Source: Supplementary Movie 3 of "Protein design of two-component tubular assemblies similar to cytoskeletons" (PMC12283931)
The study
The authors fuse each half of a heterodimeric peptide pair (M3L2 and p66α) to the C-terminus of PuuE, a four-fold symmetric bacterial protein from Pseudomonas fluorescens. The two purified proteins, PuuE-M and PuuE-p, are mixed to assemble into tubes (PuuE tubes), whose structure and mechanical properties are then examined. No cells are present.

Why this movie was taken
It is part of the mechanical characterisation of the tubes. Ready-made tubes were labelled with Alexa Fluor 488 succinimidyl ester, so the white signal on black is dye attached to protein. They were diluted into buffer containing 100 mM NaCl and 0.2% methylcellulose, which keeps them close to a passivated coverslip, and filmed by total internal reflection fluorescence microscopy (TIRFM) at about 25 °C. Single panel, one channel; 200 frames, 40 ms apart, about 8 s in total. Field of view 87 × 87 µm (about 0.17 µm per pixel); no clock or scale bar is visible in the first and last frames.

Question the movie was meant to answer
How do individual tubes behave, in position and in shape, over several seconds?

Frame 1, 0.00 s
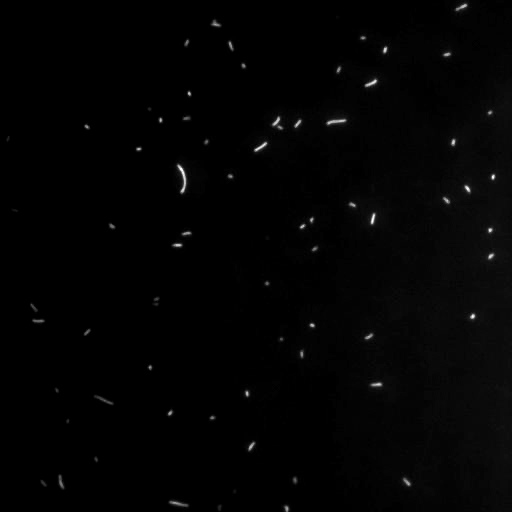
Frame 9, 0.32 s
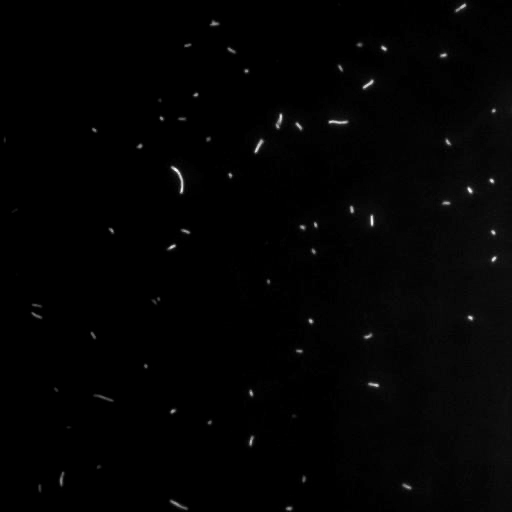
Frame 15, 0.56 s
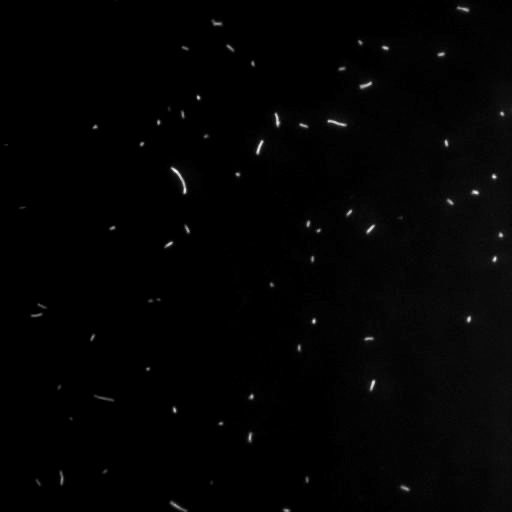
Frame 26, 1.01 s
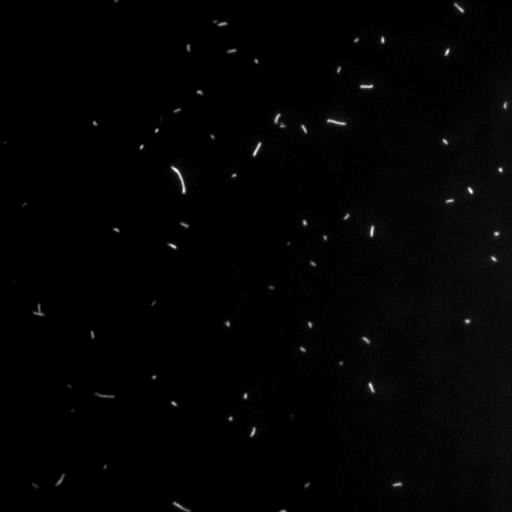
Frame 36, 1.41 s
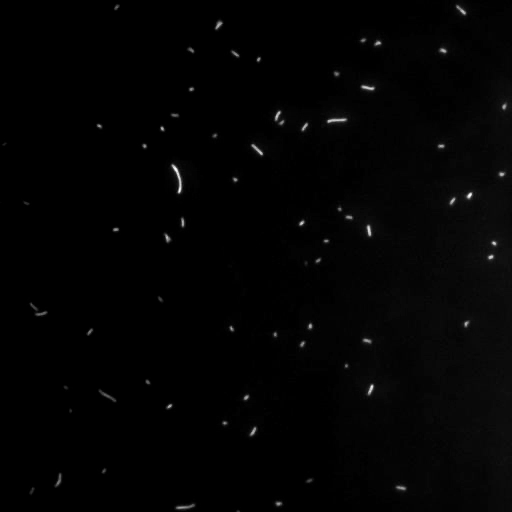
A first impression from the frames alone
The 5 µm tube's bend remembers its side for seconds, then switches once through an S-shaped form. The frames show this tube bulging one way for about 2.4 s, passing through a nearly straight, faintly S-shaped form near frame 63, then bulging almost always the other way for over 5 s. It does not turn end for end. Within each period it straightens and re-bends, sometimes in about 80 ms, yet returns to the same side. A straight elastic filament should forget its side within a few bending relaxation times, which the notes put at about 0.3 s even for an actin-like stiffness. A curved tube rolling over is the simplest explanation. However, the middle and ends did not visibly dim, as they should if the arc stood up out of the evanescent field. The S-form, with the lower half already bent the other way, could mean the reversal starts at one end and spreads. That would suit a lattice that can switch between bent states, as proposed for some microtubules and flagella. This is one tube and one event. It matters because treating the arc as thermal rather than built in changes the inferred persistence length several-fold.

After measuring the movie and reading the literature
Some protein tubes keep a built-in bend
A few of these designed protein tubes seem not to be straight rods wobbling at random: in at least 2 of the 12 longest tubes measured, a lasting bend stays on one side and then quickly becomes its mirror image, most simply because a permanently bent tube rolls over near the glass.

The first reader saw the longest tube keep its bend on one side, straighten, and keep it on the other. The pixels confirm this, for one tube and one lasting event: curvature is positive in 59 of 59 early frames, crosses zero in frames 61-64, and is negative in about 98.5% of later ones. The ends do not swap.

What cannot be tested comes first. There is no height signal, no second colour and no second TIRF movie, so rolling over is inferred, not seen.

Is the bend built in? I compared each tube with a straight, thermally bending one in two ways. Using the paper's stiffness and free-rod timing, 5 of the 12 longest tubes fail to fit, including this one. But straight-looking tubes also remember their bend 6-15 times longer than that theory allows, so this test is too harsh. In the harder test the slow time is fitted freely: 2 of 12 tubes still do not fit (3 of all 22), and the long tube only marginally so (p = 0.054). The clearest is a tube of 1.8-1.9 um that changes side four times, with both halves mirrored and the same brighter end throughout. The second of the two was sometimes touched by a neighbour. Made-up images show that the tracer recovers known bends and does not create two states in straight tubes.

So some tubes are very probably bent by construction, and the long one probably is. It recovers from fluctuations in about 0.1 s yet keeps its side for seconds. Rolling over near the glass is the simplest cause of mirror-image states; the long tube does not dim, so it would have to flatten on the way.

The idea of a lattice switch spreading from one end loses its main support, because the same S-shape appears in frames 73, 93 and 171 with no reversal. One observation does not suit simple rolling: the upper half of the long tube bends much less afterwards.

The paper prints this reversal in Fig. 3c, calls it random thermal bending, and fits a straight-filament formula to get 19.7 um. If the bend is permanent, that value is too low. For this tube removing the mean bend changes 9-11 um to about 80-90 um. However, the authors expect 3-45 um from differences in diameter alone, so how far the published value is off remains unmeasured. Theory of curved filaments on surfaces already predicts such shapes (PMC7023455); the new part is a measured time course in a designed tube.

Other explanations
1. Straight tube, slow thermal bending (the paper's reading). For: cannot be excluded for the long tube alone (p = 0.054 with a free slow time of 2.2 s); straight-looking tubes also have unexpectedly slow memory. Tube diameters differ, and the authors' response estimates Lp from 3 um (C4) to 45 um (C10), with C6 at 9.9 um, close to this tube's 9-11 um about zero. Against: about 0.1 s recovery within each state, and 2 of 12 other tubes that no zero-mean Gaussian with one slow time fits. About 25% for the long tube; under 10% for the 1.8-1.9 um tube.
2. Lattice switching that spreads from one end. For: unequal curvature before and after, imperfect mirror of the upper half, an S-form at the switch. Against: the S-form recurs without a switch; the short tube's two states are mirror images of similar size. About 7%.
3. Helix squeezed flat with a moving twist-kink. For: predicted by theory (PMC7023455); all 7 frames flagged as S-form (5 apart from the two spoiled ones) have the same sense, 0 the reverse. Against: no travelling inflection resolved. About 10%, overlapping with rolling.
4. Rigid arc standing up while rolling: strong dimming expected (field depth assumed), none seen for the long tube; still possible for short ones (intensity near crossings +1.7%, spread 5.3%).
5. Axis-flip artefact: excluded for the 1.8-1.9 um tube (0 ambiguous frames) and the long tube (0); the 1.3-1.4 um tube has 2 ambiguous frames and a neighbour in contact, so its count is less safe.
6. Sticking to the glass: the long tube keeps diffusing and turning. About 2%.

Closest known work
PMC12283931 (opened): same tube and images, read as thermal bending of a straight tube. New here: signed curvature over time, two mirror-image states in some tubes.
PMC7023455 (opened), the nearest independent paper: theory and simulation of intrinsically curved, twisted filaments on a surface, giving circular or wavy shapes with kinks where the bend changes side. Same: built-in bend plus confinement gives arcs and inflections. Differs: no experiment, no time course, no designed tubes. Left as new: a measured time course in a designed protein tube.
PMC11637093 (opened): multistable helical filament in a cylinder; theory only.
PMC13463538 (opening of abstract only): non-uniform curvature of adsorbed collagen by AFM; static.
Taute 2008, Mohrbach 2012 and Sanchez 2010 appear in the reference list of PMC7023455 and were not opened. That a permanent bend should be removed before computing stiffness is established knowledge; my searches returned no open paper to cite.

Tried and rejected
Repeated frames and saturation: none of note. End-for-end turning: rejected. S-form as the start of the reversal: not specific. Standing-up rigid arc: no dimming.
My first version called the timing decisive and rejected the straight tube on theory-based relaxation; a check shows that straight-looking tubes are also slower than that theory, so I no longer rely on it, and for the long tube the claim is weaker.
Two tubes of about 2.9 um were first used as straight controls. They are single-peaked around zero, but one of them holds a side for 1-2 s, so they are imperfect controls.
Frames 160 and 181-184 of the long tube are spoiled by a touching tube; 160, 181 and 182 were dropped. The 12-tube cut at 1.27 um was chosen for traceability after tracing; counts for all 22 are given too.

